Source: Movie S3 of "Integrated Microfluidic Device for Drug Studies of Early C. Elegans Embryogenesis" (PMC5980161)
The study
The authors build a PDMS-on-glass chip that squeezes embryos out of gravid adult C. elegans with pressure pulses, carries them by flow into an array of single-embryo traps, and allows long imaging and timed drug delivery.

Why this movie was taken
It is part of the test of the chip itself, with wild-type embryos and no drug. All images are brightfield, with no fluorescent marker. The background is a recording of the trap array: thin lines are the walls of the serpentine channel, and the dark dots in the two rows of traps are embryos, loaded at different stages. The central inset is a zoom on one trap holding one embryo, starting at the one-cell stage (matching still images: 50×/0.55 objective, 23 °C); it is absent from the last frame. The printed clock (H:M) runs from 00:00 to 13:21; whether it applies equally to inset and background is not stated. No scale bar is visible in the first and last frames; embryos are about 30 µm in diameter.

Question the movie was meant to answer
How do embryos extracted and held on the chip develop over many hours, in one trap and across the array?

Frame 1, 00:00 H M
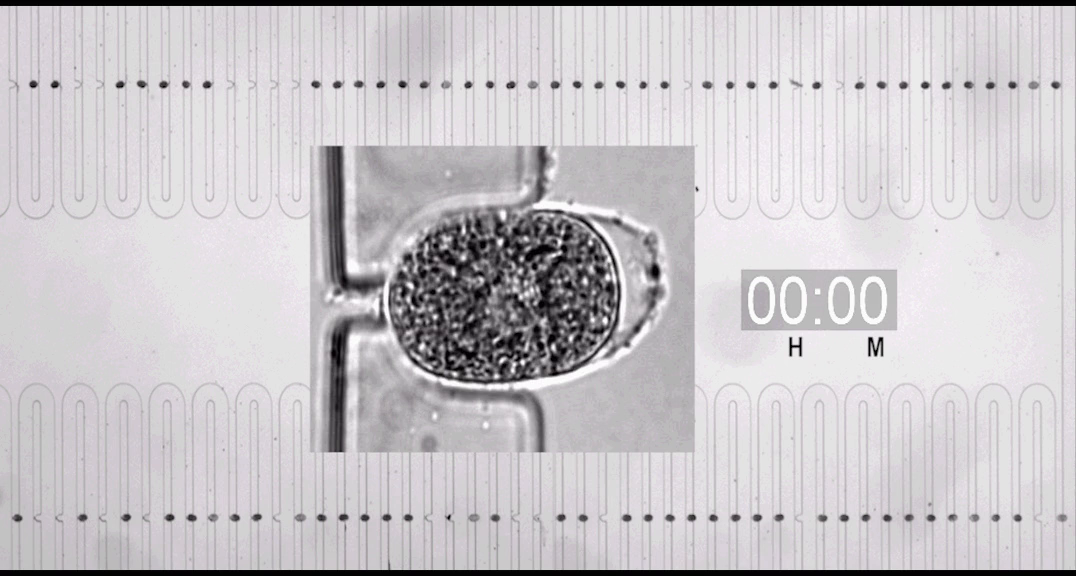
A newly fertilised C. elegans embryo is a single cell packed with maternal yolk and lipid granules, enclosed in an eggshell with an underlying permeability barrier. It carries its own food, so it can develop outside the mother if it keeps its shell intact and has oxygen and a suitable temperature. Known work shows that PAR proteins polarise the zygote, the pronuclei meet, and an off-centre spindle divides it into a larger anterior AB cell and a smaller posterior P1. Rapid divisions, gastrulation, elongation and hatching normally follow within roughly half a day at this temperature. The movie tests whether wild-type embryos squeezed from the mother and held in flow still run this programme, without drug.

The trapped embryo is still undivided: no furrow or cell boundary crosses its granular cytoplasm. A paler, granule-poor zone near the middle suggests that centred pronuclei or an early spindle is excluding the yolk, so first cleavage is probably close, although brightfield cannot resolve which. The cell's margin is smooth and continuous. A loose envelope beyond one end could be part of the egg coverings or adherent maternal material. Many neighbouring traps hold embryos, but their stages cannot be read at this scale.

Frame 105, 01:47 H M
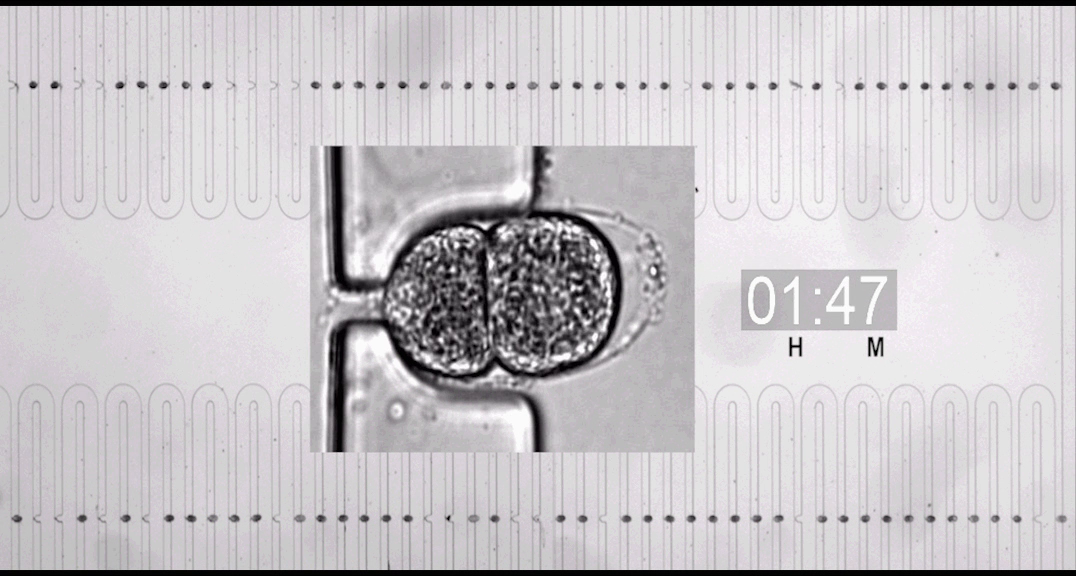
The zygote has completed its first cleavage, and its two daughters differ in size as expected when PAR polarity pulls the spindle off centre. The larger cell, on the open side, is probably AB and the smaller, by the trap's neck, P1, although no fate marker confirms this. The pale central zone faded by 00:16, consistent with nuclear envelope breakdown and spindle assembly. At 00:33 the margin was notched at one point, probably the start of actomyosin ring constriction, and by 00:49 a membrane fully separated the cells.

Neither cell has divided since. By 01:47 deeper clefts flank their boundary, perhaps from mitotic rounding, though changed focus exaggerates the edges. At 23 °C the two-cell stage normally lasts only about 15 minutes, so nearly an hour means either that this embryo is slow or that the printed clock does not time the inset. The neighbouring embryos remain in their traps, their stages still unreadable.

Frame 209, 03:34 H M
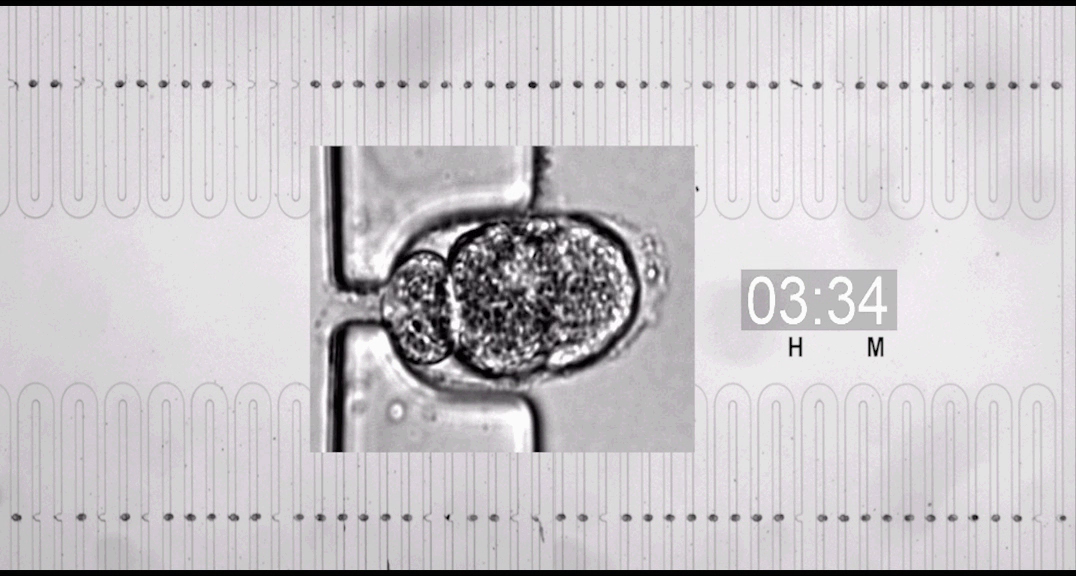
The two-cell embryo has divided in the order expected of AB before P1. The larger cell lengthened toward the open end and an oblique cleft split it by 02:53, while its smaller sister was still whole. By 03:10 a small cell had separated beside the trap's neck, probably P2, the germline daughter of P1. P1's delay is known to depend on PAR-driven unequal sharing of cell-cycle regulators, so the sequence strengthens the earlier AB and P1 assignments. The large mass beside P2 probably contains ABp and EMS overlapping in depth, with ABa at the open end; only three outlines are distinct.

AB took about two printed hours to divide, roughly eight times too long, and P1's lag of about 17 minutes looks similarly stretched, suggesting a normal programme on which the clock does not run true. The clefts at 01:47 probably were not mitotic rounding, since they shallowed by 02:20 without division.

In the array, eight of the 76 trapped eggs, all pale since the start, shrink and darken together between 02:04 and 02:12 and stay that way, while the others keep their size. Embryos with a defective permeability barrier are known to shrink in hypertonic buffer (PMC5603424). The medium therefore probably became more concentrated, although no frame shows this directly, and these eight are probably unfertilised eggs or damaged embryos.

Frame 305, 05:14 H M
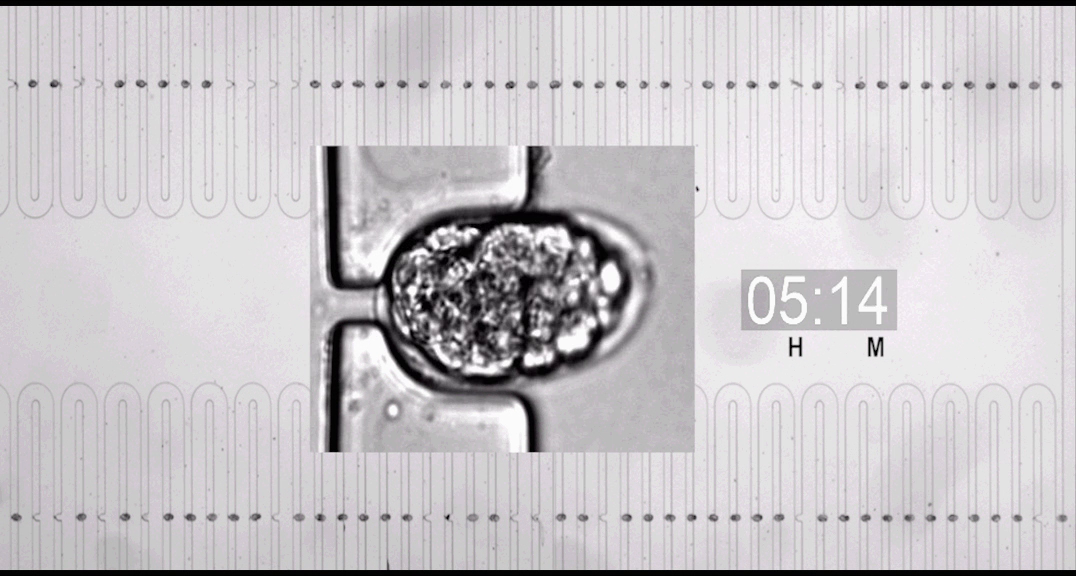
The embryo has moved from a few large blastomeres to a cluster of many smaller ones, with no obvious gain in overall size. This is cleavage without growth: maternal cytoplasm and yolk are partitioned within the eggshell, and short cycles known to alternate DNA synthesis and mitosis leave little time for growth.

The large cells persisted past 04:07. By 04:24 the presumed P2 had flattened broadly against its neighbour, closing much of the cleft between them, probably as adhesion and cortical tension reshaped their contact. Many small granular cells were evident by 04:41, and rounded cells bulged at the open, presumably anterior, end by 04:57. These are probably AB descendants, which normally divide fastest. Overlap prevents a cell count, and no ingression is visible, so gastrulation cannot be called.

Several rounds of division within about 17 printed minutes are implausible after such slow early ones, so the earlier idea of a proportionately stretched programme needs correcting: the inset's timing is probably uneven or has a gap.

Between 04:24 and 04:32 the eight shrunken eggs in the array swell and pale back to their earlier look. A reversible volume change fits water leaving and re-entering across a leaky boundary, probably as the medium was restored. Their darker neighbours again do not respond, as expected if their permeability barriers are intact.

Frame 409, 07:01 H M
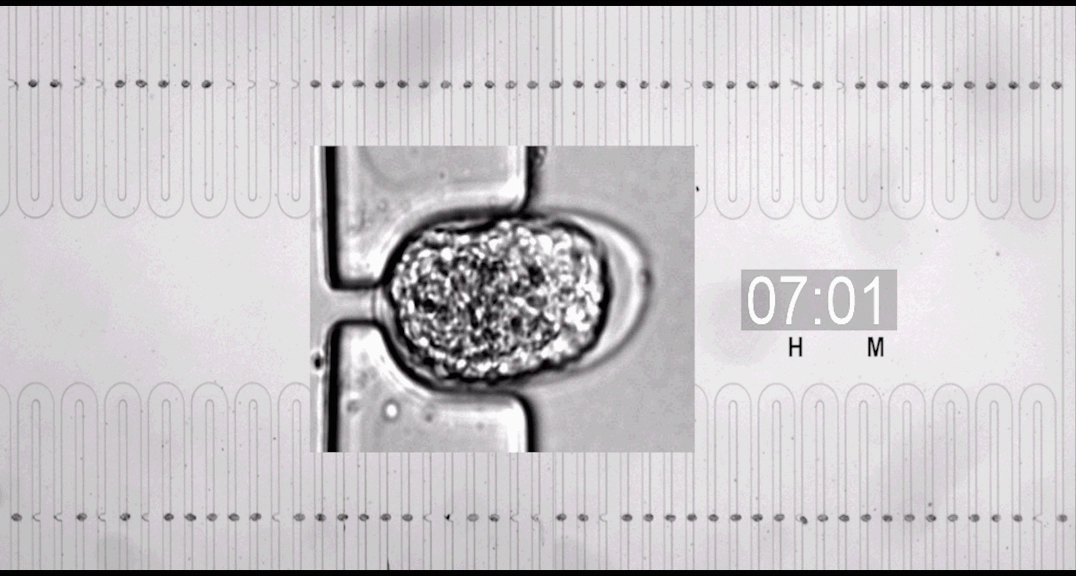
The embryo has gone on cleaving into ever smaller cells and has drawn together into a compact, nearly smooth mass. The coarse rounded cells of 05:14 gave way to finer granular units by 05:30, while the open end stayed lobed and close to the shell until about 06:03. By 06:20 that end had become blunt and pulled inward, and at 07:01 a clear space separates it from a smooth outer envelope. This makes the loose envelope noted at the start most likely the eggshell. The fluid-filled layer beneath the shell is known to be larger at the anterior end (PMC5603424), which also fits the open end being anterior.

Cadherin-based adhesion and actomyosin tension probably flatten the surface cells together, reducing the bulges between them. Gastrulation normally overlaps this period, moving gut, germline and mesoderm precursors inside, but I cannot follow any cell inward, so it remains an inference. No bend or lengthening marks the start of body elongation.

All the neighbours stay trapped. The dark ones have lost about a third of their density since the start, probably through development, whereas the eight pale eggs are almost unchanged apart from their temporary shrinkage. Such divergence argues against a lighting drift and for pale eggs that are not developing. A dark, roughly embryo-sized object has lodged beside an empty lower-row trap since about 06:45; its identity is unclear.

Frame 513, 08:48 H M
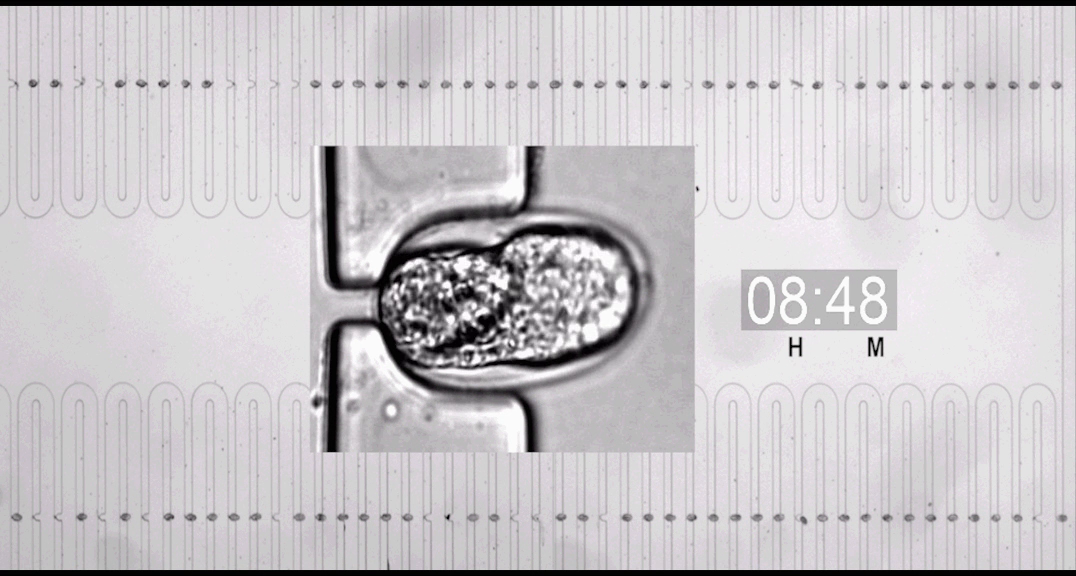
The embryo has switched from dividing into more cells to reshaping itself into a worm. A faint dent on one side at 07:18 does not persist at 07:26, but a dent is unmistakable by 07:34 and deepens into a clear notch by 07:51–08:07, giving the bean and then comma shape. This side is presumably ventral. The broader, paler lobe at the open end is probably the head, which fits the earlier anterior assignment, and the narrower, coarsely granular part by the neck is the tail region.

By 08:32 the body has slimmed, leaving space along its flanks, while the head has advanced to nearly fill the gap at the open end of the shell. Known work attributes this to epidermal cells that enclose the embryo, then squeeze it through circumferential actin bundles and actomyosin, so width is traded for length. The dark transverse boundary at 08:32, oblique by 08:48, probably marks a folding tail seen after the embryo rolled; muscle twitching could cause this but is not resolved.

Dent to early fold in about 75 printed minutes is near the normal pace, so the inset's timing again looks uneven. All the neighbouring embryos remain trapped.

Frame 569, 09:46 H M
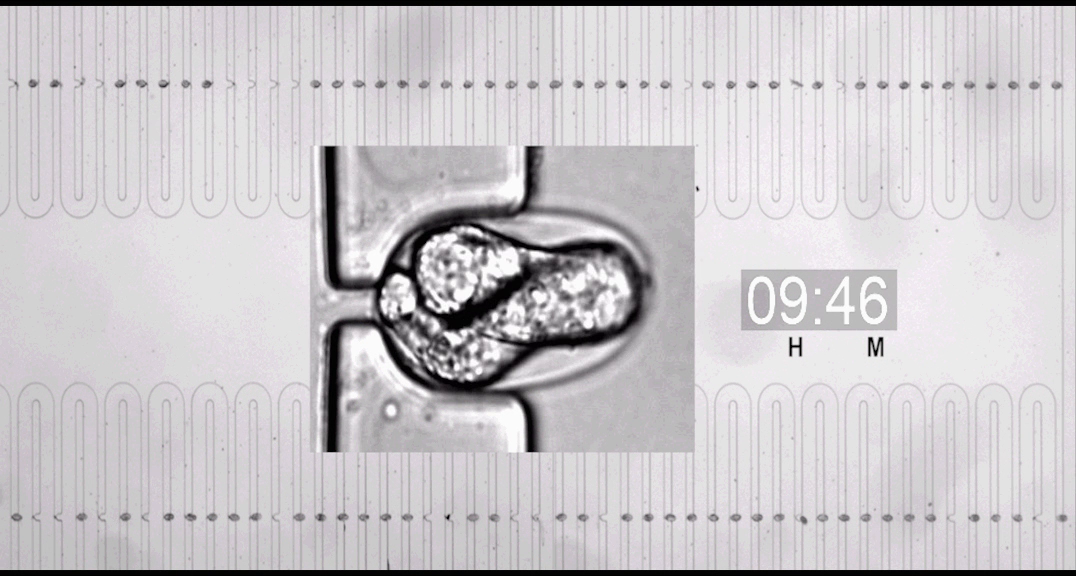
The embryo is lengthening into a thin worm that has to fold back on itself, and it has probably begun to move under its own muscle power. At 09:05 and 09:13 broad body limbs overlap beneath oblique and curved boundaries. By 09:38 the body bends sharply and ends in a narrow, rounded profile near the neck, probably the tail or a loop seen end-on. At 09:46 several slimmer limbs are separated by a deep cleft, suggesting elongation beyond two-fold.

The pose changes in every view, strengthening the earlier suggestion of twitching, though individual contractions are not resolved. In other studies, embryos without working body-wall muscle stall near two-fold: muscle tension, passed through hemidesmosomes, helps the epidermis remodel and keep elongating. Such rolling means the head can no longer be assigned securely to the open end.

The eggshell still confines the embryo. One lower-row trap now seems empty, perhaps through hatching, but no larva is visible.

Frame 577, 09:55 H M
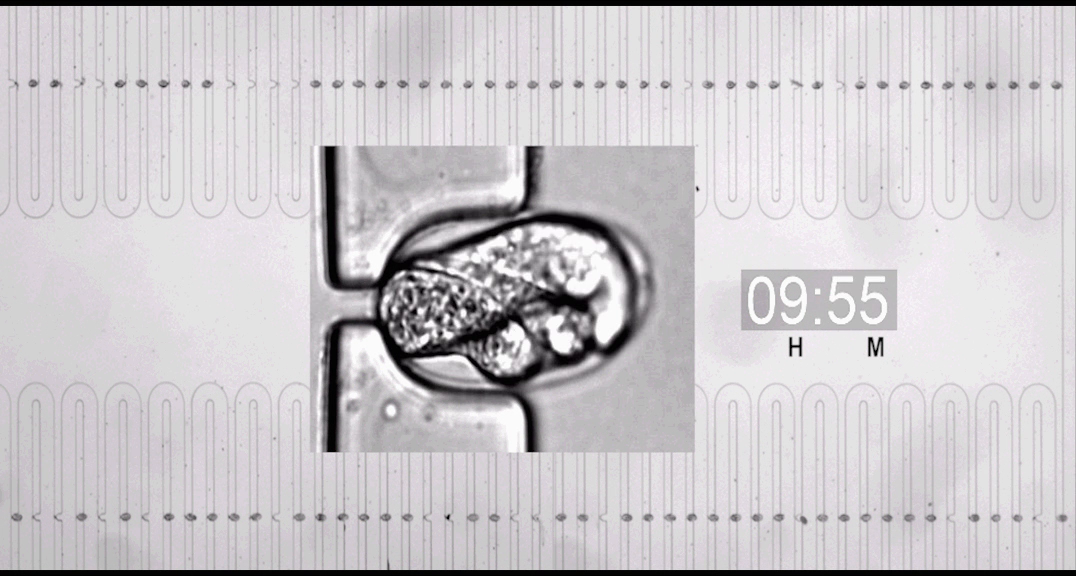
The folded embryo has rolled and rebent inside its shell, most likely by contracting its body-wall muscles. The small rounded profile by the trap's neck at 09:46 is gone, and a broad, densely granular limb now fills that place. Another limb runs along one flank and hooks around the open end, with smaller profiles tucked inside the bend. Elongation alone would lengthen the body gradually; moving whole limbs within nine printed minutes fits alternating contraction of dorsal and ventral muscles, though no single contraction is caught.

The hooked limb and tucked profiles agree with a body past two-fold, but overlap prevents measuring any gain in length since 09:46. The densely granular limb may be a stretch of gut, which normally keeps much of the remaining yolk, or just a limb in sharper focus. Faint cross-ripples beside one inner bend could be epidermis buckling where it is compressed.

The shell stays closed around the embryo, and the neighbouring traps show no clear change.

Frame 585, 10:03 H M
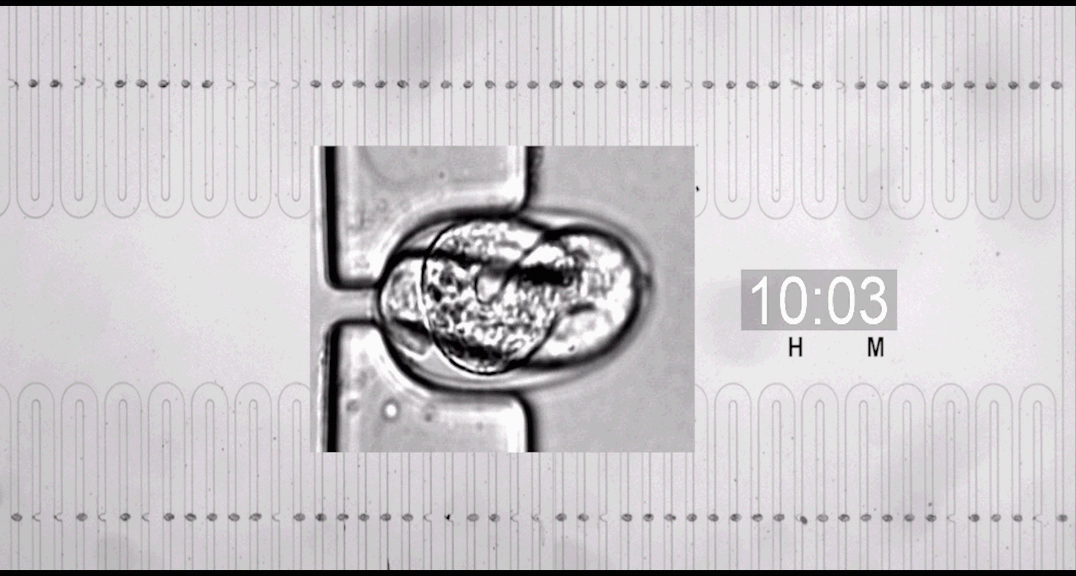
The embryo keeps turning over inside its shell, again most likely by contracting its body-wall muscles. In eight printed minutes the broad limb beside the trap's neck has given way to a narrower, paler part of the body. A thick, rounded limb now lies crosswise over mid-shell, and another fills the open end. Their outlines cross, so the body is stacked at several depths, as expected of a long, folded worm. In other work, early twitching occurs without synaptic transmission, so this movement need not mean a working nervous circuit.

Coarse granules again coincide with the limb that has a thin, sharp outline. This favours focus over the earlier suggestion that the densely granular limb is gut. The small clear profile at mid-shell could be a tail tip or a gap between folds.

Overlap still hides any gain in length. The shell remains closed, with no sign of hatching, and neighbouring embryos show no clear change.

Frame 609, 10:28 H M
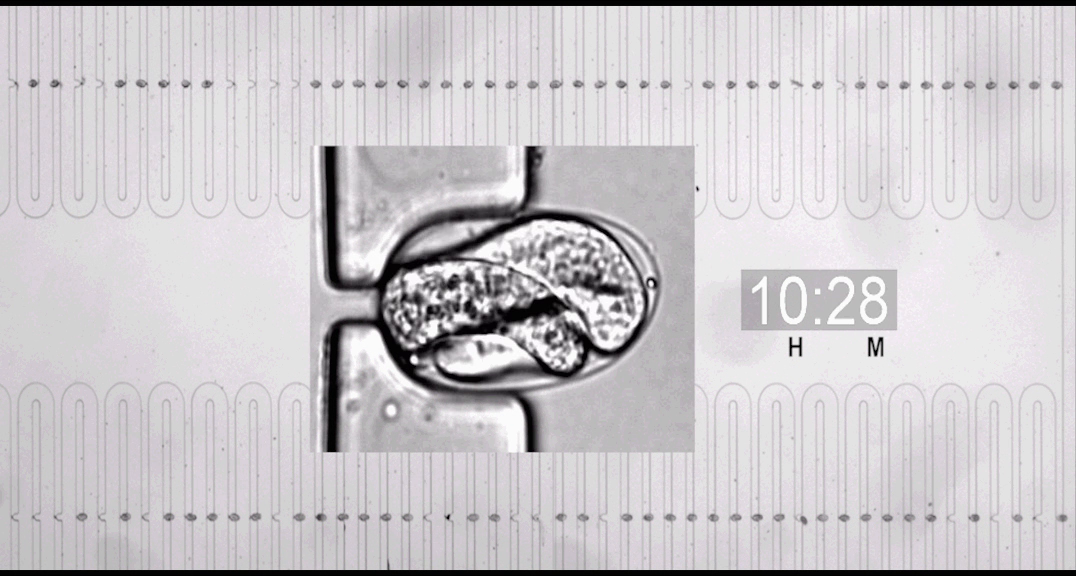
The embryo is still flexing and rolling, most likely under body-wall muscle power, and is now folded enough to suggest it is nearing three-fold length. By 10:11 one limb crosses the shell obliquely, at 10:19 broad limbs flank a slender pale segment, and by 10:28 the body sweeps round the open end while narrower parts fold beneath it. Clear fluid now surrounds much of the body, giving it room to turn, although overlap still prevents a length measurement.

The slender segment is sharply outlined at 10:19 and 10:28 yet almost free of coarse granules. This weakens my earlier view that focus explains the granularity: regional contents probably contribute, with yolk-rich gut filling the coarse limbs and the clear segment being a tapering body end, head or tail.

The focal shell remains closed. Two more lower-row traps, one near each end, now look empty; hatching or washout could explain this.

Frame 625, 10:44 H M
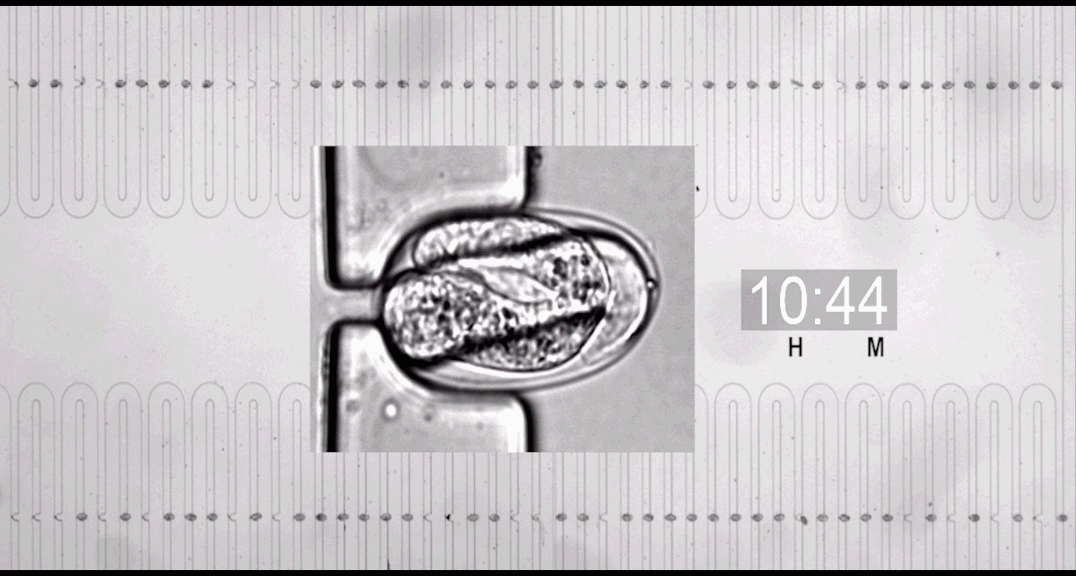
The embryo is still rolling and refolding under its own muscle power, and its body now packs into more, slimmer folds. At 10:36 two broad granular limbs cross near the trap's neck. By 10:44 at least three granular lengths run nearly side by side along the shell, and a clear, granule-poor length curves round the open end. This packing supports a body close to three-fold, although the change from 10:36 is mostly a new pose, since growth in length would not rearrange limbs this fast.

The clear curved length again suggests that the body differs by region: it is probably a head or tail end with little yolk, while the coarse lengths carry gut. A pale, pointed profile at mid-shell could be the tail tip or fluid between folds. No muscle, pharynx or cuticle structure is resolved.

The focal shell stays closed. At least one more lower-row trap appears to have emptied, consistent with hatching but not proof of it.

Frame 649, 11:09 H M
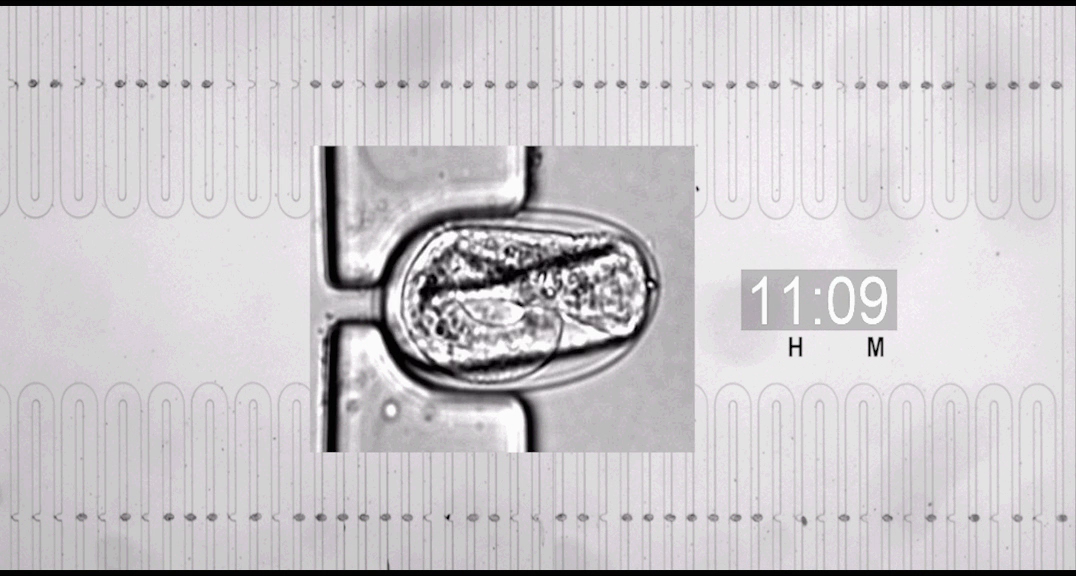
The embryo is probably still working its body-wall muscles at close to three-fold length, turning inside the shell without visibly breaking out. At 10:52 the body doubles back tightly, with a long granular limb across the shell and a small rounded profile above it containing a faint ring. This could be the body seen end-on, the ring perhaps being gut or pharynx lumen, or simply a tapered tip. By 11:01 broad limbs cross at different depths, and by 11:09 they lie lengthwise again. Such fast reversals fit bending rather than growth, and no further lengthening can be measured.

A pale, lens-shaped area lies between limbs at 11:09, much as at 10:44 despite the new pose, which favours a fluid gap over the tail tip suggested earlier.

Several neighbouring traps have emptied in both rows, now including the upper one. Staggered loss fits embryos loaded at different stages hatching in turn and larvae being carried off by flow, but no larva is caught, so washout of unhatched embryos remains possible.

